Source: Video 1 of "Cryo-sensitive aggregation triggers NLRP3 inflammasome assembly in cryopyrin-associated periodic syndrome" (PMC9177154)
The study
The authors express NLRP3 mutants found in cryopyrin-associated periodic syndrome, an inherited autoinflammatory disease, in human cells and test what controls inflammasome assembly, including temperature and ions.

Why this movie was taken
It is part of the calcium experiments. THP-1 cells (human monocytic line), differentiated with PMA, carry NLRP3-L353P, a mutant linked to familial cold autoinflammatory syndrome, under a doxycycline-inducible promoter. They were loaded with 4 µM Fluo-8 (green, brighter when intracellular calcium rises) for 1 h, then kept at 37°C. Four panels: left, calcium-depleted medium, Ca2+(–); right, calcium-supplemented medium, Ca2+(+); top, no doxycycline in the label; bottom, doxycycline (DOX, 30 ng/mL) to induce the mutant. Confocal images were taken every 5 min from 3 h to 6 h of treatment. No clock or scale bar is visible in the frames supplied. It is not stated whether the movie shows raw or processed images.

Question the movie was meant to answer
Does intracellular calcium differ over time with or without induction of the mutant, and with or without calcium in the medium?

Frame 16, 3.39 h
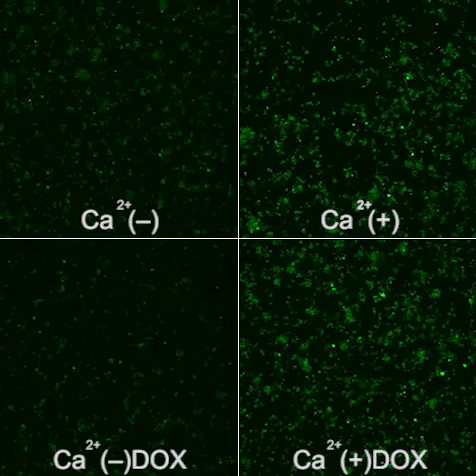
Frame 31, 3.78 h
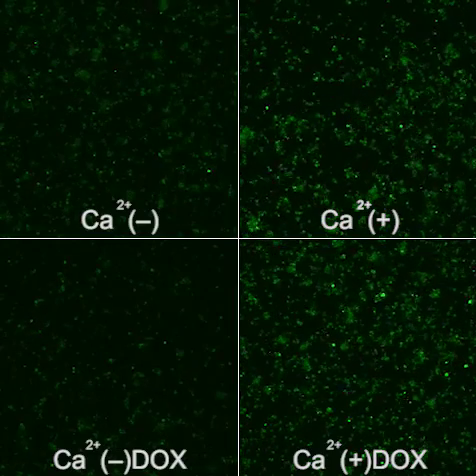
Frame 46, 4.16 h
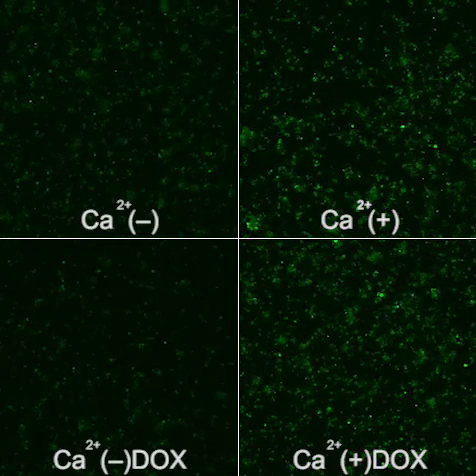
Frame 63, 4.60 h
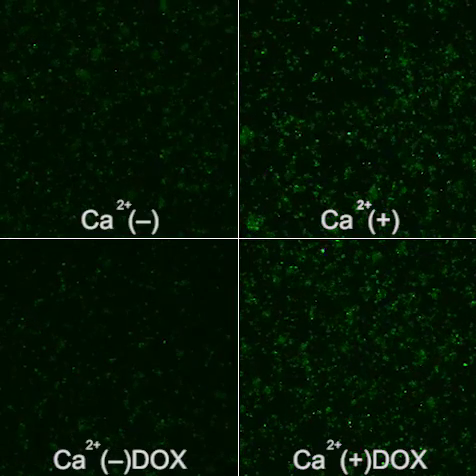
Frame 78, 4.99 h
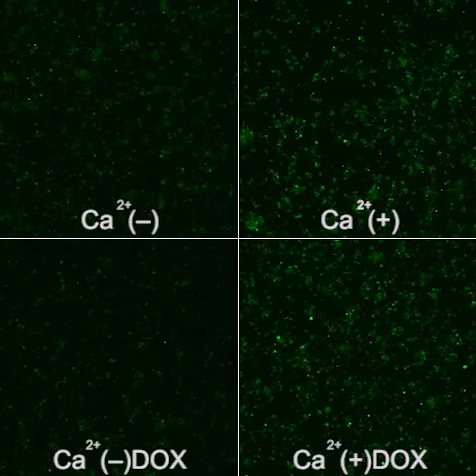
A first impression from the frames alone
Flaring builds up and then continues as scattered single-cell events instead of a wave. Frames show: by the notes' counts there are about 4, 8, 12 and 15 flares in successive intervals of roughly 0.4 h to 4.99 h, then about 11 from 5.30 to 5.69 h. Population Fluo-8 falls throughout. Knowledge: inflammasome and ASC assembly is nucleation-limited and nearly all-or-none in each cell. Inference: once enough mutant has accumulated, each cell may have a roughly constant chance per hour of assembling. Any calcium feed-forward would then act within a cell and not spread through the culture. Exhaustion of a susceptible subset, or variable expression, could explain the later plateau.

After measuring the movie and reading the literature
Calcium flashes build up in scattered single cells
After a disease-linked NLRP3 protein is switched on, more and more single cells flash once with calcium (80 flashes against 28 without induction) with no detectable spread to neighbours, but the paper already plots this build-up and its own speck counts suggest the later levelling-off is not real.

What cannot be tested comes first: this movie shows neither the mutant protein nor ASC, so why a given cell fires when it does remains inference.

What is seen is clear. Cells expressing NLRP3-L353P flash with calcium one at a time. Among 40 distinct images there are 80 flares in the induced, calcium-supplied field, 28 without doxycycline and at most 1 in either calcium-depleted field, although those fields are dim. The background matters: uninduced flares do not increase and only 8 of 28 are brief, whereas 68 of 80 induced flares last one image. Brief flares in the induced field rise through four periods, 9, 17, 20 and 22. Video 2 repeats the rise (8, 23, 38, 31 events), and caspase inhibition leaves 3 events. The paper shows dye leakage and SYTOX entry just after the flash, so a flash marks a cell about to die.

There is no visible wave. Flares are no closer in space and time than chance in either field, from 8 to 100 pixels. The test's reach is limited: if 10% of flares were set off by a neighbour it would be found in 87 of 100 trials for Video 1 but only 17 for Video 2; at 20%, nearly always; at 5%, never usefully. A signal mixed through the medium would also be missed.

The proposed constant chance per hour fares worse. From 3 h it fits worse than a rising rate in both movies. After a lag it fits, but in Video 1 a steady rise fits almost as well, and fading dye could create the plateau: the largest flares shrink from 127 to 88 grey levels after the second period, and full correction for fading gives a continued rise. Against this, flare size overall shows no trend. Dye-free evidence tips the balance: the authors' ASC-speck counts still accelerate between 5 and 6 h (Figures 5D and 7E), though in other cells and subject to loss of dying nuclei. Exhaustion of a subset is therefore also less likely.

The build-up itself is published: Figure 6E plots this experiment, and 6F gives 0.17 flaring cells per nucleus, near my 0.15 per object. Stochastic adaptor assembly and varied speck timing are known. Left as new is only a bounded absence of local spread in two fields. A tagged mutant imaged with a calcium dye, at sparse and dense plating and with flow, would test both timing and spread.

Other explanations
1. The plateau is a dye or detection effect, 55%. For: dye-proportional flares would fall in detection from 0.82 to 0.29, and correction turns 12, 17, 24, 21 into 15, 31, 60, 72; the eight largest flares fall from a median of 127 to 108 to 88 after the second period; speck counts keep rising. Against: fixed-size flares are detected evenly (0.81, 0.78, 0.78, 0.87), flare size has no overall trend with time (rho 0.06, p=0.57), and the first period has the smallest large flares (60).
2. Expression sets waiting time, 50%, can act with nucleation. Untested here. Figure 5F shows foci mostly at similar fluorescence in different, ASC-free cells; it has no waiting times.
3. A used-up susceptible subset, 15%. About 15% of objects had flared; D303N flares decline late; rising speck counts speak against it for L353P.
4. Local spread. None seen, but 5% of triggered events would be missed (5 of 100 trials in Video 1, 0 of 100 in Video 2); 10% was found in 87 and 17 of 100, 20% in 100 and 99. Spread involving 10% or more in Video 1, or 20% or more in Video 2: about 5%. Weaker spread is untested. A signal mixed through the medium would not cluster: 15%.
5. Background events: 28 without DOX in Video 1, so some early DOX events are not mutant-driven. Explains the early level, not the rise.
6. Drift, focus or compression as the whole cause: under 3%.

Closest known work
Nearest: PMC9177154 (source; passages and figures opened): same cells and events, rate plotted; left as new: only the test for local spread and the hazard fit.
PMC13012725 (passages opened): nucleation barriers make adaptor assembly stochastic, ASC supersaturated; same proposed principle, no NLRP3-L353P calcium timing.
PMC11168392 (passages opened): THP-1 ASC-GFP cells differ from cell to cell in speck timing; different stimulus and readout.
Abstract or opening only, leads: PMC10055258 (preprint of PMC13012725), PMC5682879, PMC10847128.

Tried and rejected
Counting all 119 frames (two thirds are repeats). Reading the green decline as falling calcium (encoding jump; Fura-2 rises). Constant hazard from 3 h. First spread test on merged sites removed the closest pairs, so it was rerun unmerged; still no excess. The earlier small power estimate (90% and 50% at 10%) was replaced by 87 and 17 of 100, which weakens Video 2. Late decline as proof of exhaustion (last versus third period p=0.77 and 0.52). Treating all 80 events as mutant-driven (28 occur without DOX). A check failed on a syntax error, rerun as 27.

